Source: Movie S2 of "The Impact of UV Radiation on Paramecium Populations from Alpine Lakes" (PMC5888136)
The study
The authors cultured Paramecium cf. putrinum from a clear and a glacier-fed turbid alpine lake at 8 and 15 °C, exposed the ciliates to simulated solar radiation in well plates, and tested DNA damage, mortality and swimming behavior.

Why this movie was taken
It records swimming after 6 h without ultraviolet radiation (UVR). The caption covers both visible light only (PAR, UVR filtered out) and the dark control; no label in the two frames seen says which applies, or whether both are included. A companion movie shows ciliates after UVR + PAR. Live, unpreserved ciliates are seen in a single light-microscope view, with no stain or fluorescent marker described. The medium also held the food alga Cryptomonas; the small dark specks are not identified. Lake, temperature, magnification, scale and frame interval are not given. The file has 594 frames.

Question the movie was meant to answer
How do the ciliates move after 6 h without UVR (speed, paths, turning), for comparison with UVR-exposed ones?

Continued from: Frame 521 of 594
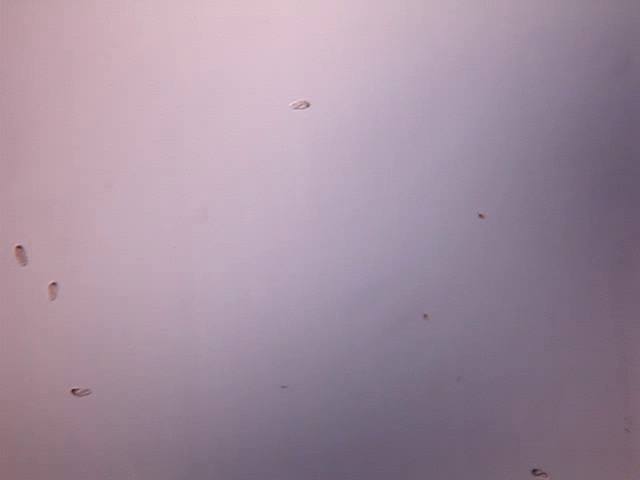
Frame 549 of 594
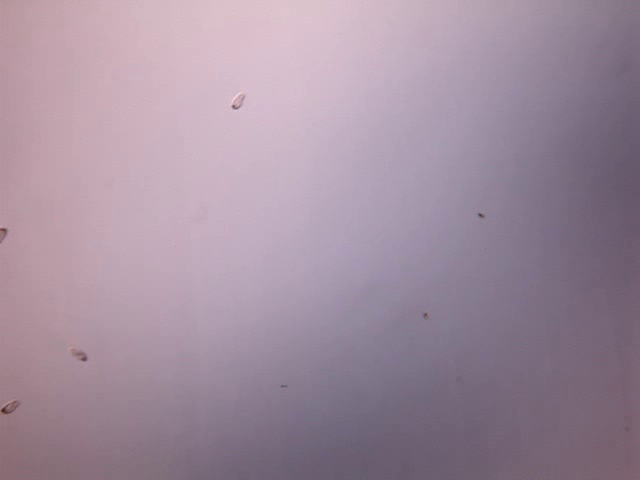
The two Paramecium cells that had just slowed now swing counterclockwise through well over a half-turn each, so their slowing was the start of a reorientation rather than uneven frame timing.

The left-hand one backs up. Over successive frames its whole body slides about half a body length toward its original rear while its dense end swings from up to left; it then pivots on through down and swims off down and to the right. This sequence, slow, retreat, swing, resume, repeats the reversals seen earlier in other left-hand cells, and a brief calcium-driven beat reversal is its likeliest cause. The cell keeps its length as it retreats, so tilt does not explain the shift. No obstacle or contact is visible, so it was probably spontaneous.

The uppermost cell makes its first quarter-turn almost in place, then runs round a wider arc without retreating, which suggests forward thrust recovering. Reversal is therefore not needed for every sharp turn.

The lower cell glides over three body lengths, bending slightly with its internal line still visible, so non-rolling gliding can also curve. The leftmost cell exits, and one entering nearby may be it returning. The lower-right cell leaves.

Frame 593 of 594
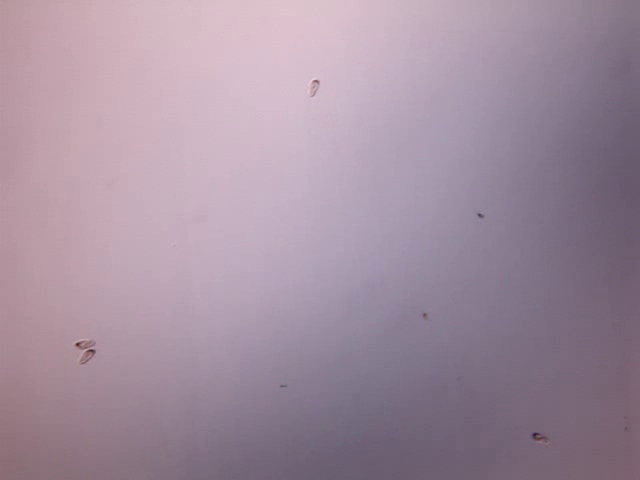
The Paramecium cells end the movie still swimming forward and turning counterclockwise, so ciliary thrust and steering persist through the whole recording. The uppermost cell sweeps about a half-turn over four to five body lengths, slowing briefly partway, and the left-hand cell that had backed up completes a similar arc, turning tightly once but without another retreat. A newcomer at the lower right enters dense end first and curves the same way.

The cell near the lower left edge turns more abruptly. Its dense end swings from down-left through down-right to up-right while its body slips slightly back, by perhaps a sixth of a body length, then it runs about four body lengths. A weak calcium-driven reversal fits, though so small a slip is close to what a tight pivot would give.

It meets its curving neighbour, bringing its dense end against the other's flank, and both slow to about half speed as they lie together. The uppermost cell keeps pace, so frame timing is not responsible. Touch or shared drag probably slows them. Neither backs up before the movie stops, which is too soon to show avoidance or lasting pairing.

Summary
Each Paramecium is a single cell rowed by thousands of cilia, too fine to resolve here. In studied species, an oblique beat drives forward swimming, and calcium entry briefly reverses it. Here the cells swam throughout, from frame 1 to frame 593, so their ciliary motors and ATP supply were working. They kept their elongated form, and a dense patch usually led.

Most paths curved counterclockwise. By frame 175 several cells had completed whole loops, while the central cell ran straight and left. Single cells alternated between tight turning and straighter runs (frames 263–411), so thrust and steering varied partly independently. Forward swimming was broken by brief back-up-and-pivot turns (frames 121–130, 217–223, 305–311, 341–347, 520–527), each a retreat of about a quarter to half a body length followed by a large counterclockwise swing. One of these followed contact with a neighbour. One fast cell turned clockwise without backing up and then wove about eight body lengths (449–497). At frame 593 two cells lay together after slowing.

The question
The movie answers this partly. Without UVR, these cells swim persistently forward at roughly a tenth of a body length per frame, in curved or looping paths, mostly counterclockwise, with some straighter runs, and they occasionally reverse, pivot and resume. Five such avoiding reactions are fairly clear and a few more are marginal (64–67, 82–86, 364–373, 550–554). Without a scale or frame interval, true speeds and reaction rates cannot be given, and about one frame in three is a repeat. Few cells, re-entries and the unlabelled treatment limit any average. The companion movie after UVR + PAR shows only two cells, which hardly travel: typically under a hundredth of a body length per frame, one keeping its orientation and one slowly turning. That contrast is large, but frame intervals may differ and two cells are few.

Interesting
Counterclockwise bias. Nearly all measured turning is in this sense. Inherent asymmetry in the cilia or body, acting near a surface, could bend the usual helix into circles. I am confident of the bias, but not of its cause; clockwise turns (449–469) show it is not absolute. Tracking cells at the upper and lower surfaces and in deep water, with known image orientation, would test this.

Avoiding reactions with and without contact. Four of the five clear reversals had no visible contact, while the one at 341–347 followed a touch on a neighbour. In P. tetraurelia, reactions also arise spontaneously, and most contacts trigger none [PMC10206458]. I am fairly confident that the bodies moved rearward, less so of the calcium cause. High-speed imaging of the cilia, with calcium lowered or ciliary calcium channels impaired, would test it.

A dense leading patch. Most cells carry it at the front, suggesting an anterior store of crystals or food vacuoles. Its position is fairly certain, its identity unknown. Polarized light would reveal crystals, and chlorophyll fluorescence would reveal ingested algae; comparing starved with fed cells would show whether it depends on feeding.

